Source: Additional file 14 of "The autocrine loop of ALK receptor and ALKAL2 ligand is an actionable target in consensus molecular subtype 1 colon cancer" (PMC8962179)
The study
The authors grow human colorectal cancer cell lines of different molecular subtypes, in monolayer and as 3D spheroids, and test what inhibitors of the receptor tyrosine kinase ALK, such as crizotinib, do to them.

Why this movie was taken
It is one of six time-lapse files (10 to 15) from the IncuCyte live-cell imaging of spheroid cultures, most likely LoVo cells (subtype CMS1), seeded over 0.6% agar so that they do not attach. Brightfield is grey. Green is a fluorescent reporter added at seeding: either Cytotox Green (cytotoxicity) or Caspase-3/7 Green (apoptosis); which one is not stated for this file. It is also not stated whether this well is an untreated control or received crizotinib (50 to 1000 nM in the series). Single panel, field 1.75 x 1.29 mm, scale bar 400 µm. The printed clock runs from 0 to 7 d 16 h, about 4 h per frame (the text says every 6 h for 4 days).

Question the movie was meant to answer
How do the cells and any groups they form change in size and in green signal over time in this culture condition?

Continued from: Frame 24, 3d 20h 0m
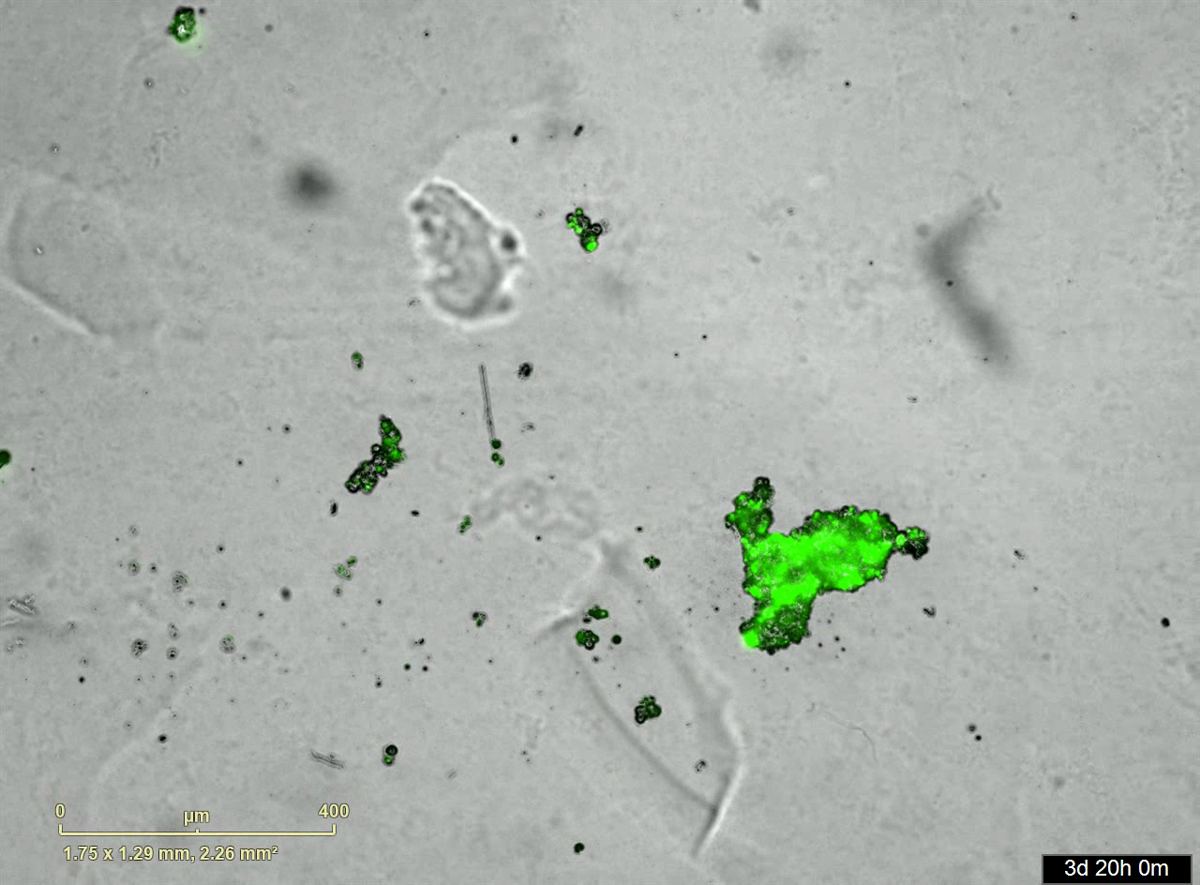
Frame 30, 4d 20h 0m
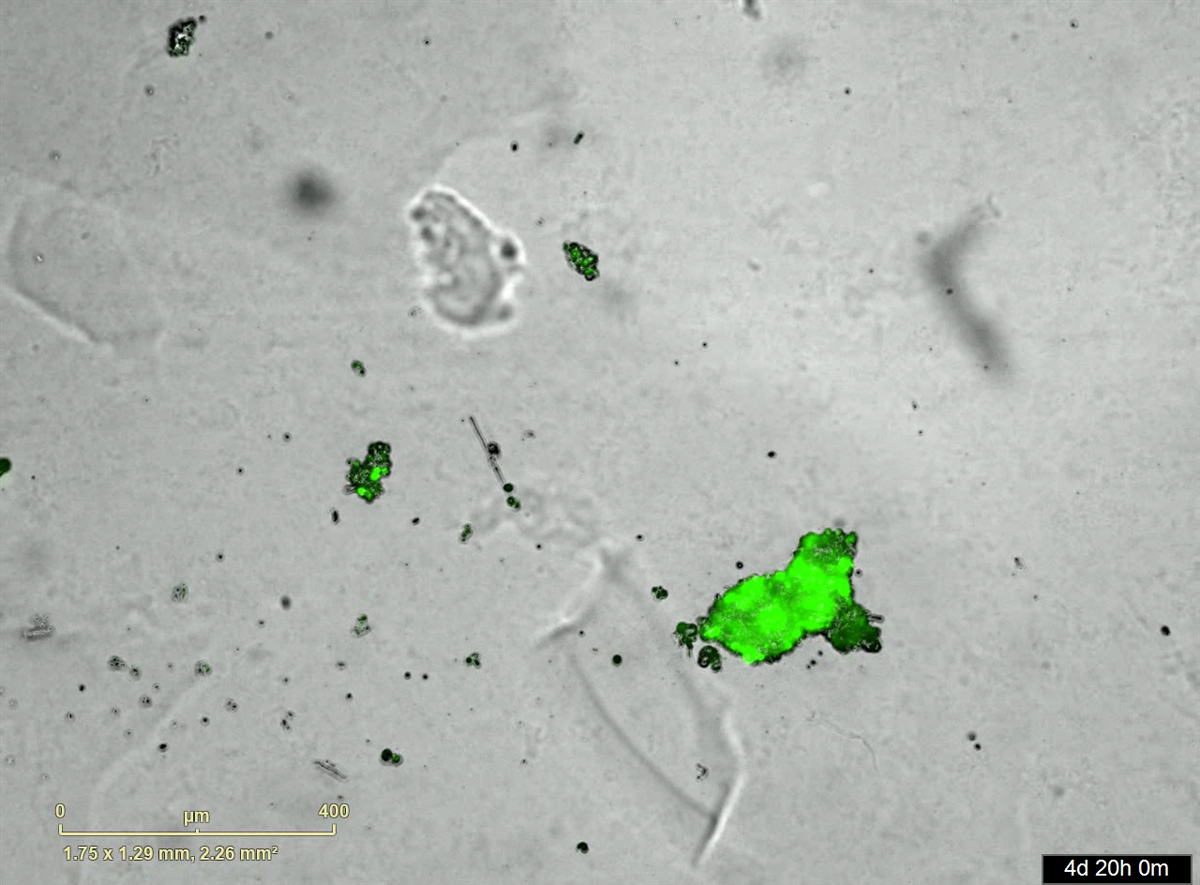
The carcinoma cells are tightening the fused body while cell death spreads through most of it. As it turned, the body drew in two of its arms and shortened from about 300 to 265 µm without obvious loss of pieces, so compaction outweighs any growth by division.

Reporter signal now fills nearly all the main body, including much of what had been weaker arm. Because it stayed extensive as the body rotated, new death is more convincing than overlap alone, although thickening still adds brightness. One stubby arm went the other way. It is the arm that had just taken in a small group at 92 h; it still held many bright cells at 96 h, but by 112 to 120 h few strong spots were left. Labelled cells may have been shed, drawn into the body or turned out of view, or their dye-bound DNA may have faded, leaving mostly living cells in sight. Oxygen or nutrient shortage could now contribute in so bulky a mass, but its cores were bright earlier, so it is unlikely to be the original cause.

Small groups to the lower left converged by over 100 µm and now lie against or close beside the body, partly reviving the agar-dip idea. The distant rod-like aggregate has shortened and gained bright patches, and the loose upper group has become a compact oval, so compaction does not require fusion into the main mass.

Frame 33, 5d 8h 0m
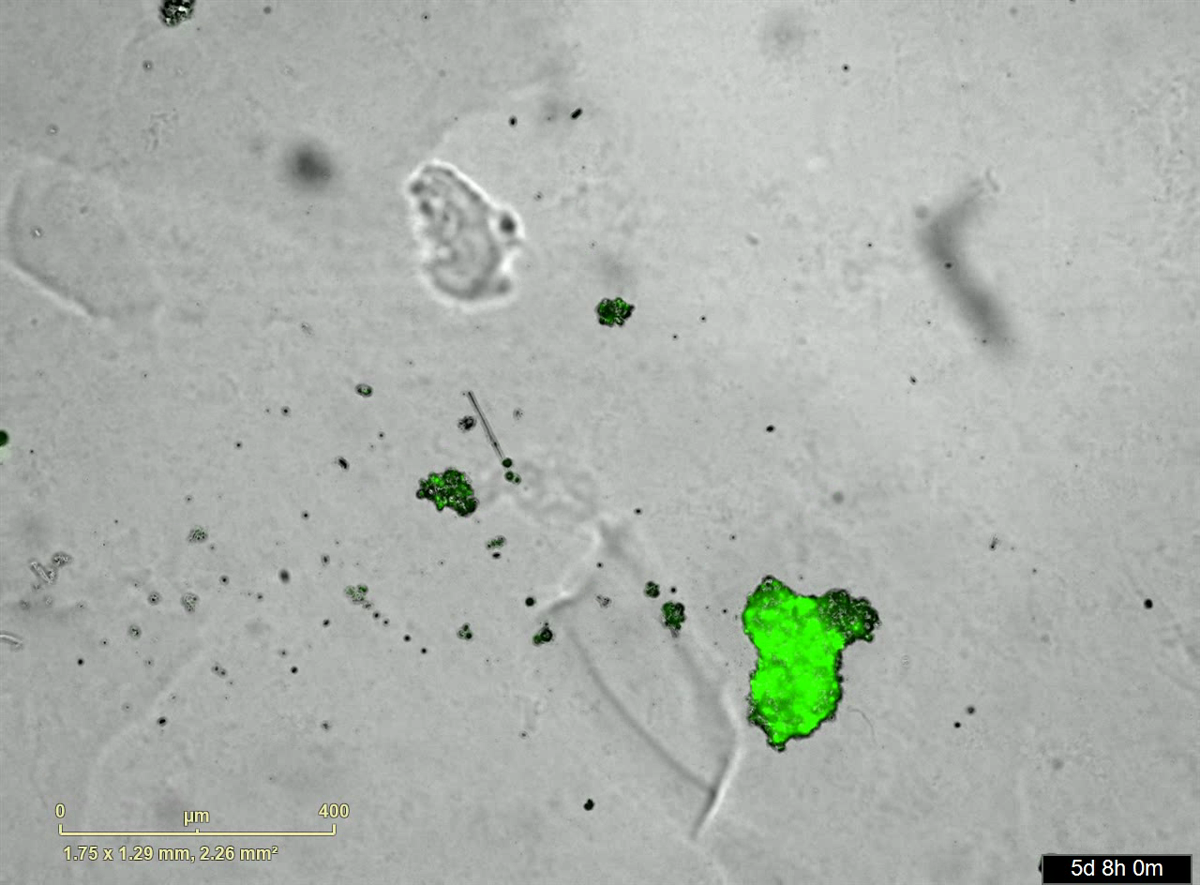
The carcinoma cells of the fused body are mostly dying, and the body changes little over this half day. It swung by 60 degrees or more as one piece between 5 d 0 h and 5 d 4 h, its length changed only from about 265 to 250 µm and its labelled area hardly at all, so adhesion holds even through reporter-rich tissue. Dead cells could no longer power cortical contraction, which might explain why the lobes persist.

The weakly labelled arm turned with the body and stayed weak, so this is a real property of its cells, perhaps better survival in a late-joined group, rather than a viewing effect. Elsewhere signal is already so extensive that further death would be hard to see.

Of the two small groups at the body's left end, one apparently attached by 5 d 0 h, while the other was left about 90 µm away. The rod-like and oval aggregates drifted about 120 and 90 µm toward the body's side of the well, the oval becoming rounder while the rod kept its length. The rod lost most of its bright patches, perhaps through rotation or fading dye-bound DNA rather than recovery; the oval was already weakly labelled and stayed so.

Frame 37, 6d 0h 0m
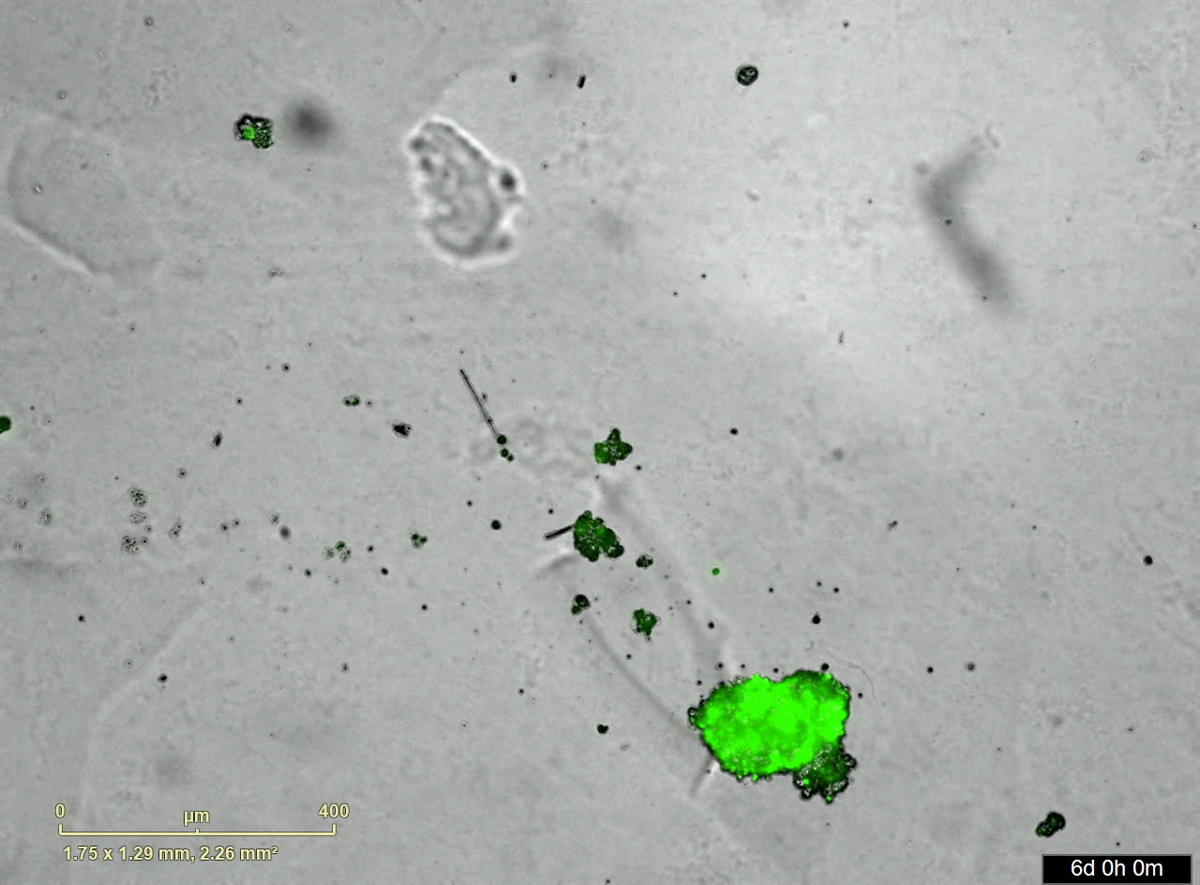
The fused carcinoma body still holds together and looks rounder, although its cells seem mostly dead or dying. It rotated far as one piece, about a quarter turn between 5 d 16 h and 5 d 20 h and nearly half a turn in the next 4 h, and the waist in its bright part has nearly vanished, leaving a stout oval about 235 by 160 µm. Residual contraction by surviving cells could explain the rounding, as could softening of dead tissue or simply a new face turned to view. Growth by division is still not evident.

The stubby arm stays weakly labelled at every orientation, apart from a few bright edge spots, so its cells probably still survive better than their neighbours.

The rod-like and oval aggregates each drifted about 200 µm or more and now lie about 65 µm apart, but have not joined. Both are dim and fairly even, so no new death wave shows there; fading dye or rotation are likelier than recovery.

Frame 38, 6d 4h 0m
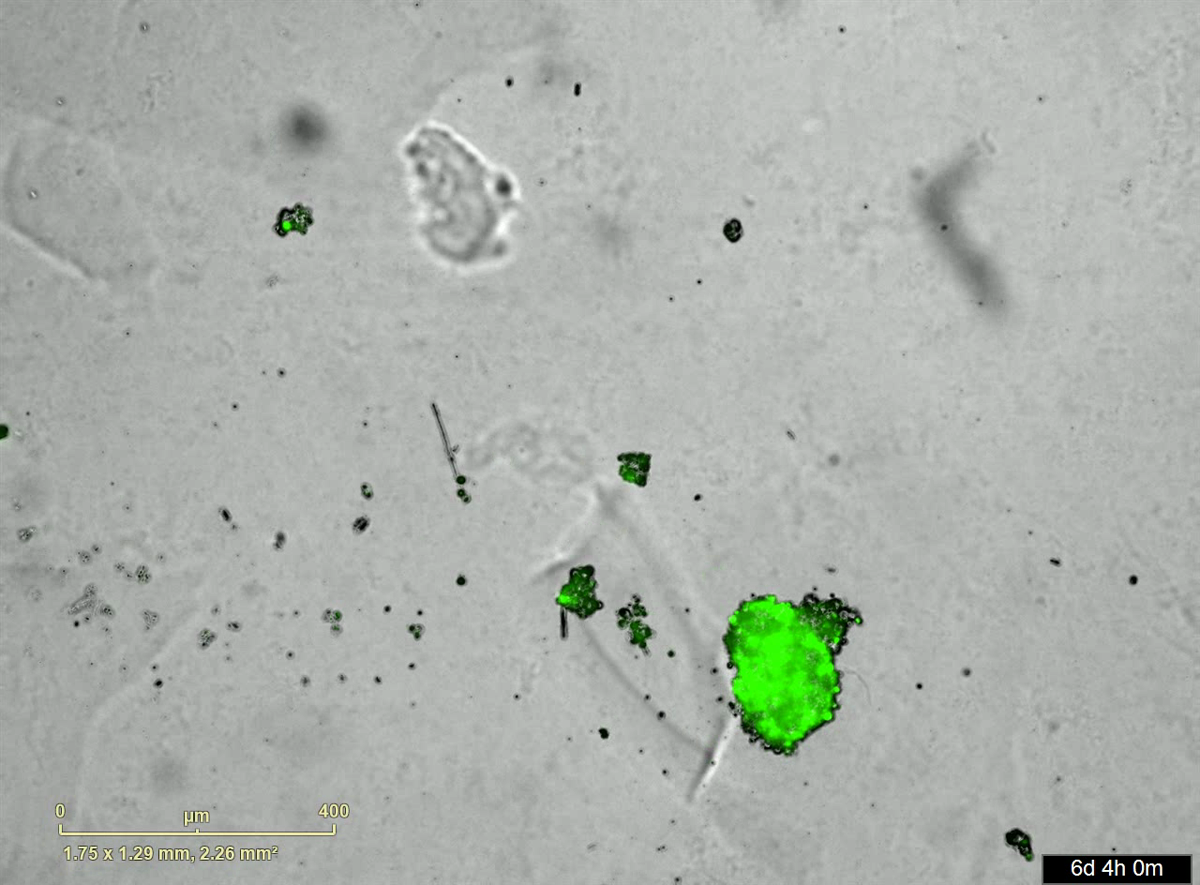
The carcinoma cells in the main body remain bound as one piece, while only the small groups are still joining. The body swung about a quarter turn and shifted roughly 80 µm, yet still measures about 230 by 165 µm. Keeping its stout shape in this new orientation makes its rounding more likely real than a favourable view, and growth is still not evident. The side arm turned with it and stayed weakly labelled, with a few bright cells, again supporting uneven survival.

Beside the body, a small group and one or more of its neighbours now form a loose, weakly labelled cluster, so some cells probably remain adhesive. The rod-like and oval aggregates, however, have separated to about 140 µm, so their approach did not lead to fusion. The lower one has rotated and gained a bright edge spot; that could be a new death, a captured dying cell (a free labelled cell nearby has vanished) or one turned into view.

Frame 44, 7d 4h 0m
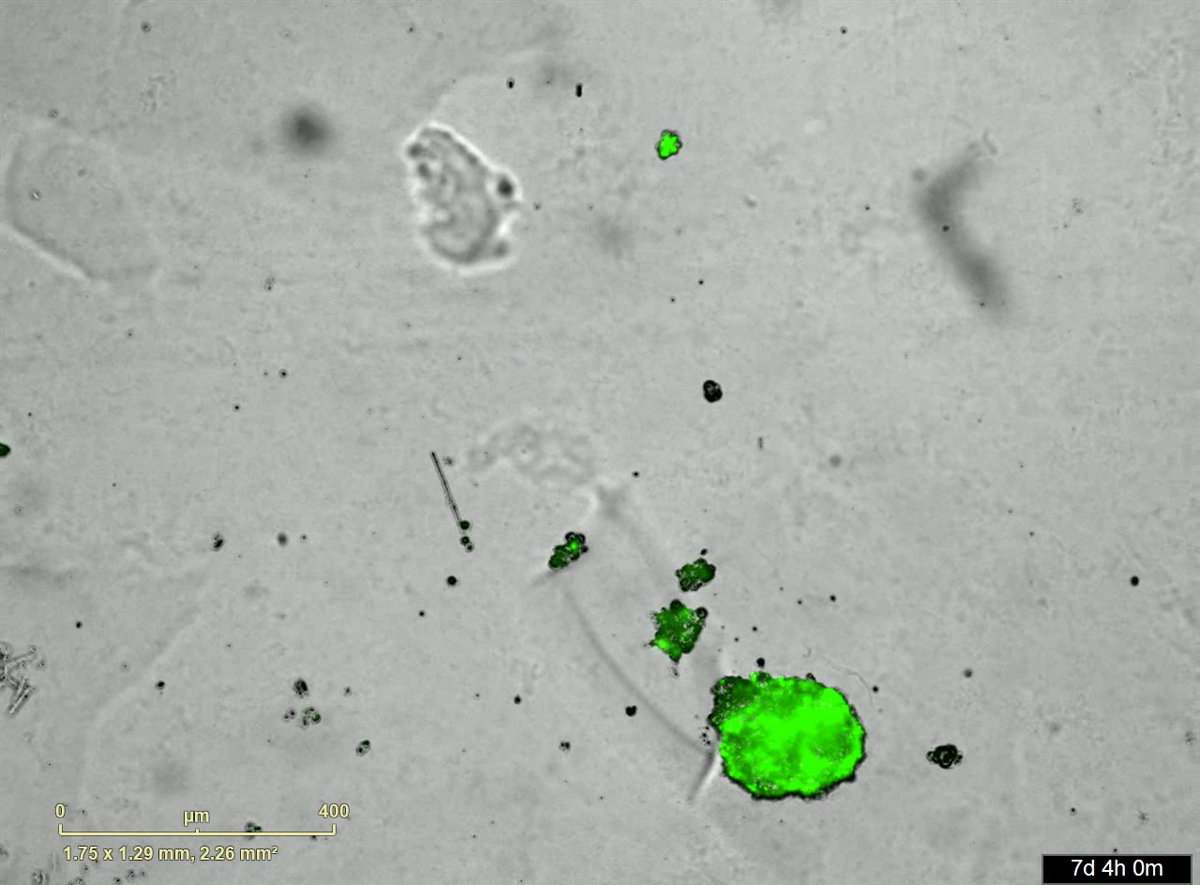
The surviving carcinoma cells can still adhere and compact late in the culture, although the main body seems largely dead. Its weakly labelled arm has shrunk from a loose, knobbly projection to a low cap, and what is left stays weak while the body turns repeatedly. Contraction by its living cells could explain this, but the labelled area of the body grew by about a tenth while the whole outline grew only a few per cent. Some arm cells may therefore have died and become labelled, or been overgrown in view by labelled tissue. The whole, still about 230 µm long, shows no clear growth.

The lower of the two aggregates that had failed to join each other took in most of the loose cluster by 6 d 8 h and the rest by about 6 d 16 h. The upper one nearly touched this product at 7 d 0 h, but a gap remains.

Small groups converged from several sides, one by over 600 µm, which favours passive collection in a dip over one-way flow. A new arrival brightened to strong, even label over its last 4 h, suggesting local death, though focus may contribute; two other small groups remain reporter-negative.

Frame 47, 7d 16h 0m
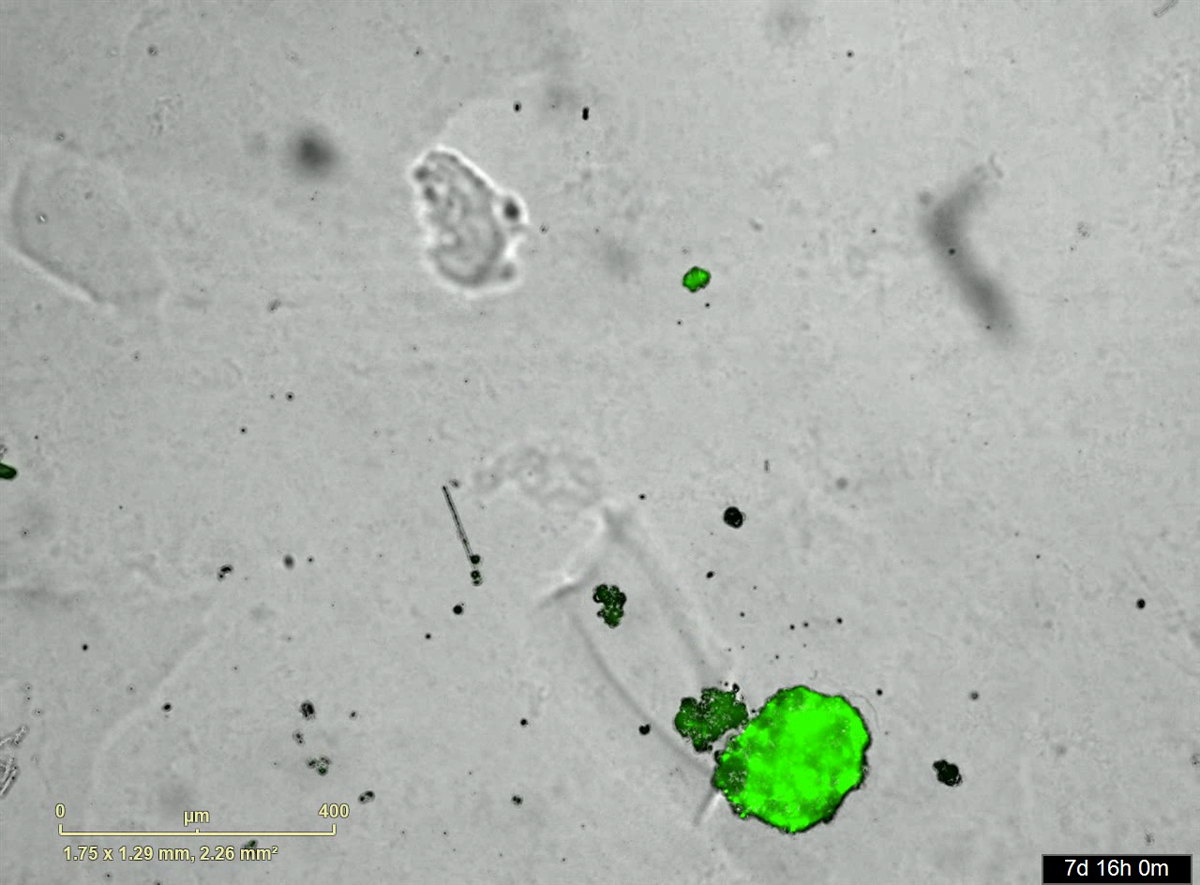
The carcinoma cells outside the main body are still adhesive in the last hours: the two aggregates that had long failed to join were one elongated body, about 145 µm long, by 7 d 12 h. By 7 d 16 h it had shortened to about 100 µm and lies against or almost against the large body, near its weakly labelled cap. Surviving cells probably drive this contraction, but complete fusion is not shown.

The large body is rounder, and its weak cap has flattened into the outline while label still spreads slightly. Living cells in the cap could be spreading, contracting or dying, though rotation contributes; growth is not evident. Two small groups, one reporter-positive and one negative, approached by nearly 200 µm, consistent with passive collection. The positive one was brighter still at 7 d 8 h and then dimmed, so its brightening may partly reflect focus, although fading dye-bound DNA is possible.

Overall, groups enlarged mainly by fusion and compaction, while death became extensive but uneven. Without knowing how this well was treated, the cause of death cannot be assigned to crizotinib.

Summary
Colon carcinoma cells deprived of substrate grip stick to one another, and the joined groups then compact. E-cadherin and the actin cortex are likely agents: in mammary epithelial and carcinoma lines both are needed for spheroids to form (PMC6361217), though P-cadherin or α-catenin proved critical in some colon cancer lines (PMC5773514). At 0 h the cells formed many loose groups, the largest about 150 µm across, with scattered reporter-positive cells probably damaged at harvest. By 28 h the largest had rounded to about 110 µm while its neighbours merged. Its reporter signal rose between 28 and 36 h and then levelled, and label also spread through the smaller groups, from a seventh of their area at 0 h to nearly half by 44 h, favouring new death. Repeated joining, strongest from 2 d 12 h to 3 d 8 h, gathered nearly all groups in the main cluster into one branched body over 450 µm long. This shortened to about 265 µm by 4 d 20 h, when label filled most of it except one arm, then slowly rounded to about 240 by 190 µm by 7 d 12 h. The projected area of all groups roughly halved by then, as expected of fusion and compaction without net growth; slow division balanced by death and packing cannot be excluded.

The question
Largely. Many small aggregates become one spheroid-like body plus a few small ones (compare 0 h, 1 d 0 h, 2 d 8 h, 4 d 20 h and 7 d 16 h). Bodies enlarge in jumps when they fuse and shrink between jumps. Reporter signal rises from scattered cells to most of the main body, chiefly by 4 d 20 h and more slowly afterwards. Two companion wells (files 10 and 13), starting with similar cell areas, also fused but then grew into masses over 700 µm across, with label inside a broad unlabelled rim. Files 11, 12 and 15 show no such sustained growth of a solid mass. Label alone is therefore not what sets this well apart; the missing growth and missing unlabelled rim are. That pattern would fit inhibitor-treated wells beside untreated ones, but none is labelled, so neither a crizotinib effect nor apoptosis versus membrane leakage is settled here.

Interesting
1. One arm lost most of its bright spots by 4 d 16 h, stayed weakly labelled beside heavily labelled tissue, and shrank to a cap by 7 d 4 h as label spread around it. The difference is real, since it survived repeated rotation. It may be a late-joined, better-surviving group that was later partly lost to death or contraction; the cause is uncertain. Confocal live/dead imaging and regrowth of dissected caps would test this.

2. Extensive label filled the largest aggregate at only 110–130 µm, while the growing companion wells had unlabelled rims at several times that size. Failed survival signalling, or too few living cells to start with, seem likelier than hypoxia. Confidence is moderate because thickness brightens signal. Unblinded treatments, a division marker and a hypoxia probe would help.

3. The heavily labelled body stayed intact and kept rounding, while groups hundreds of micrometres away gathered near it. Adhesion may outlast viability, or surviving cells may hold dead ones; a dip in the agar may collect groups. Cohesion is clear, its mechanism a guess. E-cadherin blockade, myosin inhibition, and inert beads or moulded wells would separate these.

